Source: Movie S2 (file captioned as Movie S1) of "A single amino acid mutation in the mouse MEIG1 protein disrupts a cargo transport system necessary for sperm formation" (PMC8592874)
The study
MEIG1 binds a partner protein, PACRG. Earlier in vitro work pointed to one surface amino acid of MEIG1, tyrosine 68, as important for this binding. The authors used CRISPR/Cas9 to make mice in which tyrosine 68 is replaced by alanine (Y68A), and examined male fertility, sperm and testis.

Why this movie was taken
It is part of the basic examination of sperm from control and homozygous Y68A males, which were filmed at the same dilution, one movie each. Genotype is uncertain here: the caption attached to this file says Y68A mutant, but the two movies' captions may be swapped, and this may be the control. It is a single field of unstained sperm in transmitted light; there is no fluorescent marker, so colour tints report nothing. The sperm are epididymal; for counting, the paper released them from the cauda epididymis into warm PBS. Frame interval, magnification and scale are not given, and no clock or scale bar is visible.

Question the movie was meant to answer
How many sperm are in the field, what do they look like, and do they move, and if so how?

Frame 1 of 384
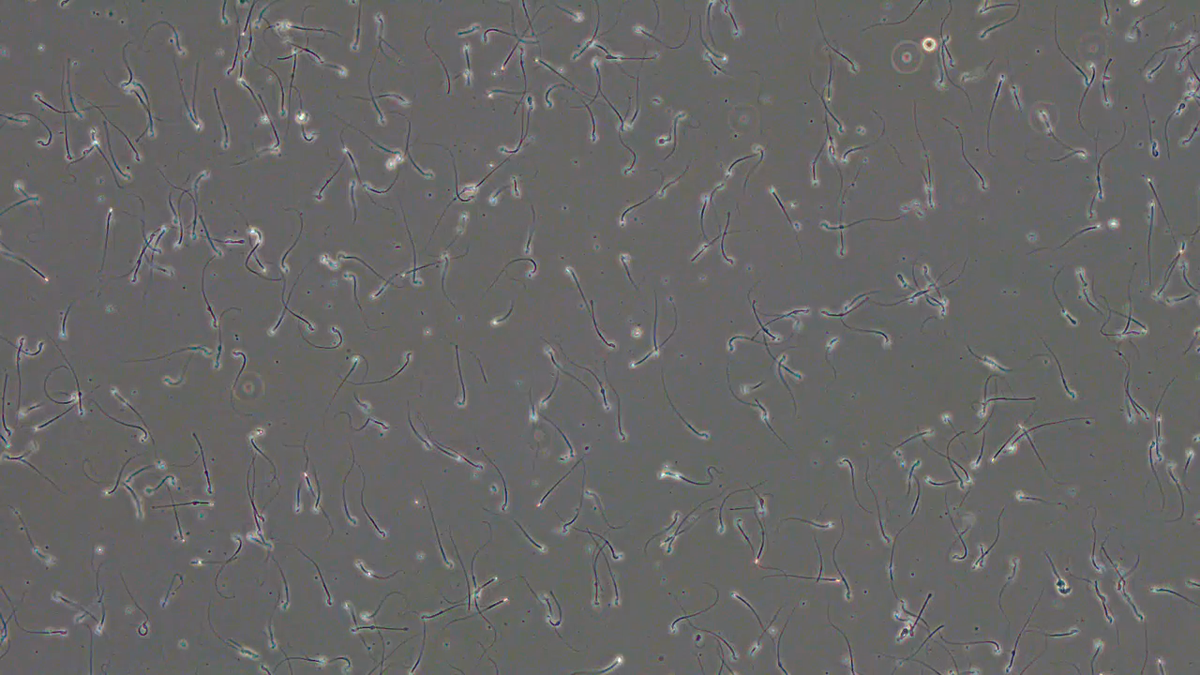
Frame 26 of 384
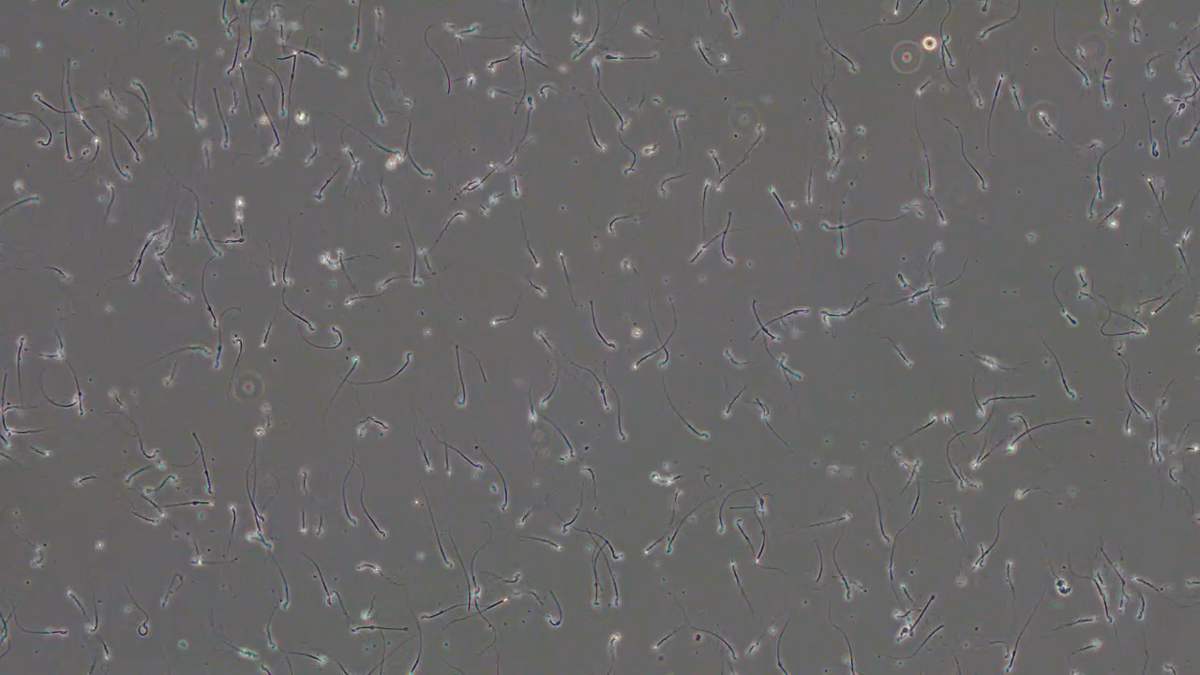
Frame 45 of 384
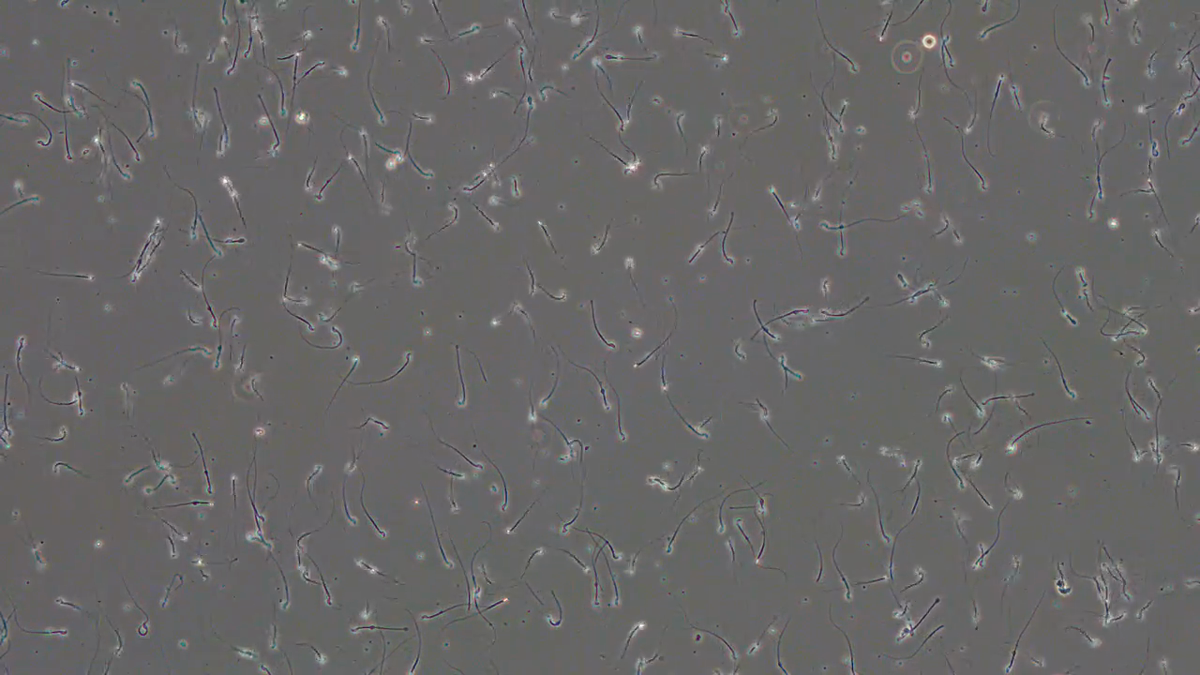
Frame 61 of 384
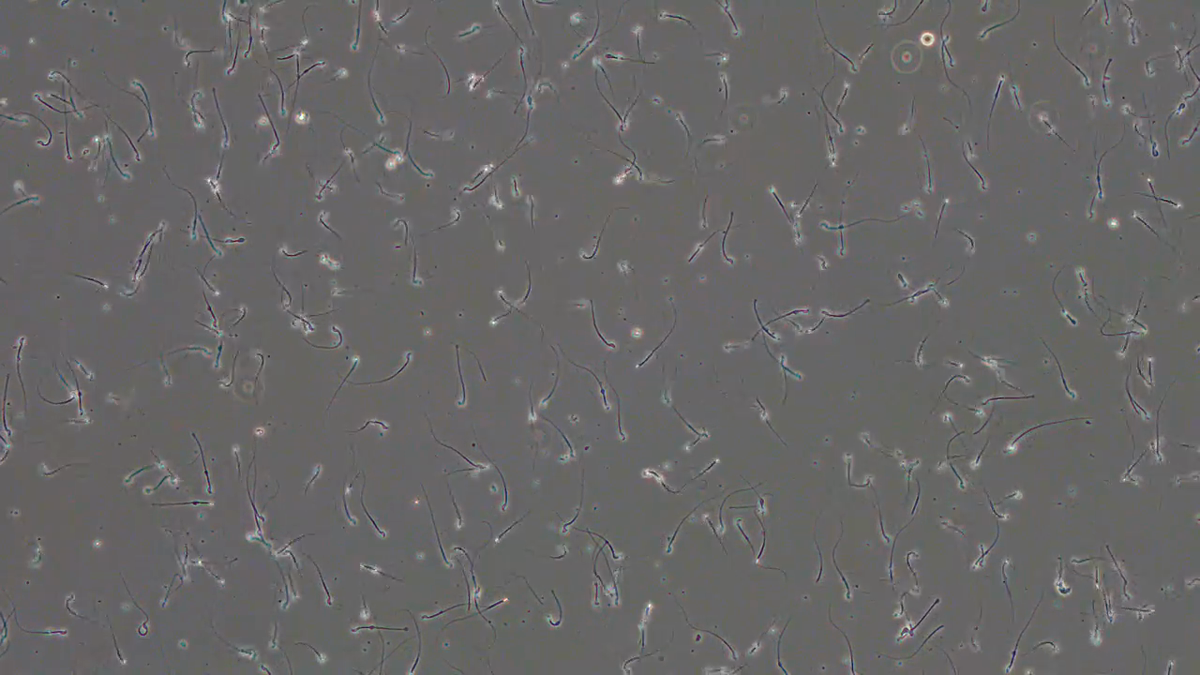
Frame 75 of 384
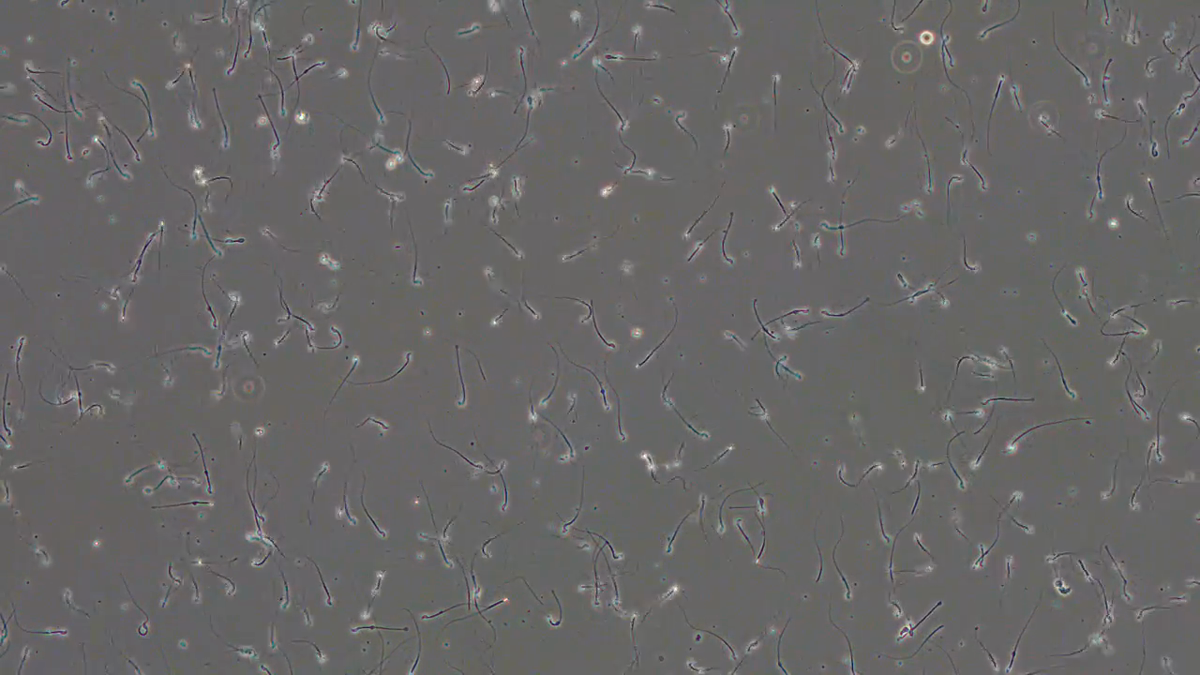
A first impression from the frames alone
A compact, apparently tailless body travels a long C-shaped arc for the whole movie with almost no visible bending. Seen: the sheets let this body be traced back to about frame 1, earlier than the notes first describe it (frame 133). It passes the S-shaped still sperm around frames 33-55, goes down and leftward, then straight down, slows around frames 219-241, and leaves down and rightward. Its pace is otherwise steady, well above the speck drift and partly against it. It stays a small oval, while ordinary swimmers show large midpiece changes and lurching gains. Inference: it may be a sperm with a coiled or hairpin-folded tail that still makes thrust, a sperm swimming steeply with its tail below focus, or a different motile cell. Propulsion by a folded flagellum in epididymal sperm would be worth describing, but a tail out of focus is the simplest reading.

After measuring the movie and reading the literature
A compact swimming sperm that only seemed tailless
One small bright body out of 34 tracked objects crosses the field looking tailless, but a thin thread shows behind it in some frames and it flashes in a steady rhythm, so it is very probably a sperm whose tail is either folded near the head or tilted out of focus; this movie cannot say which.

The question is whether a small body that seems to swim without a tail is something unusual. This is one body among 34 tracked objects. The decisive test, focusing through the cell at a known frame rate, cannot be run on this file.

The body is real and it swims. It moves at about 1.1 pixels per frame, like the other tracks (median 1.05), while trackable free specks move at most 0.21. It stays compact and wobbles less than 31 of 33 other tracks. Four others measure shorter, but one is a speck, and the three I viewed show a midpiece or tail in most frames.

Two parts of the first description are wrong. It is not tailless: the frozen opening frame shows a round head, a thin stalk and a sharp kink, and a thread trails behind in some later frames. This rests on looking. An automatic test found trailing darkness in only 5-8% of its frames, no more than in other directions, against 19-61% in 13 of 15 ordinary tracks. Nor is it inert. It flashes every 3.3-3.4 frames and rocks at twice that period; none of 23 comparison tracks has this rhythm. True rate is unknown and aliasing is possible. The path is an arc, a stall with a sharp turn, and a straight run; the regular flash is lost in the stall.

Two explanations remain nearly level. The tail may be kinked, folded or coiled near the head (about 48%): ordinary sperm look compact for only a frame or two, but this one does at every phase. Or an intact sperm may be steeply tilted or rolling, its tail mostly out of focus (about 44%): mouse sperm are known to flash as the beat plane turns vertical, with the same two-to-one relation between flash and orientation (PMC4354980). No loop is resolved, which counts against the first; no other viewed track stays compact, which counts against the second.

Neither would be a new principle. Hairpin mouse sperm that progress backward are published, and lower osmolarity makes bent tails commoner in wild type (PMC9941515). The paper's text, Figs 2 and 3 and its supplement do not mention such a cell. The other movie has no progressive sperm (0 tracks against 42), so it cannot test this; it does suggest that the captions are swapped and that this is the control.

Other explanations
(a) Intact sperm swimming steeply or rolling, its tail mostly out of focus, about 44%. For: flashing as the beat plane turns vertical is published, and in PMC4354980 the intensity cycle runs at twice the frequency of the left-right orientation cycle, the same 2:1 relation as here; the thread comes and goes; speed is ordinary. Against: 0 of the 3 other short moving tracks inspected stays compact, and 0 of 23 shares the rhythm. (b) Short-tailed or otherwise defective sperm, about 4%; cannot be separated. (c) Another motile cell, about 3%; thread and kinked stalk argue against. (d) Drifting speck, under 1%: outside the stall it moves about five times faster than the fastest trackable speck. (e) Compression artefact, under 1% for the body itself; compression does limit tail detail.

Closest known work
Nearest: PMC9941515 (passages opened). Odf4-null mouse sperm have hairpin flagella, an immotile midpiece and a beating principal piece, and progress backward; in wild type, angulation with hairpins falls from about 60% to 20% as osmolarity rises from 150 to 440 mOsm/kg. Same: propulsion with a folded tail. Differs: mutant, fold resolved; here the fold is inferred in one cell of the probable control. PMC4354980 (passages opened): advancing mouse sperm brighten once per beat cycle as they roll. Same: rhythmic flash, 2:1 with orientation. Differs: whole tail visible. PMC6023239 (passages opened): flagellar Z excursions nearly as large as XY. PMC10875271 (passages opened): V-shaped and hairpin sperm with reduced motility in Tmem225 null. Left as new: only this one compact, low-wobble cell.

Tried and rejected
Heading-aligned mean, sector ray tests and phase-folding did not bring out a tail or a loop. A second compact candidate, (832,334), was first followed; it is compact only momentarily and shows a tail, so it is rejected. A first, coarser comparison of periods used 10 tracks and was replaced by 23. The raw blob count in mmc1 was misleading because of slow debris drift and was replaced by lagged-difference tracking. The dark bead at the end of the thread in frame 181 may be a passing speck and was not used. A collision at the stall was not tested. No conversion to micrometres or hertz was possible.

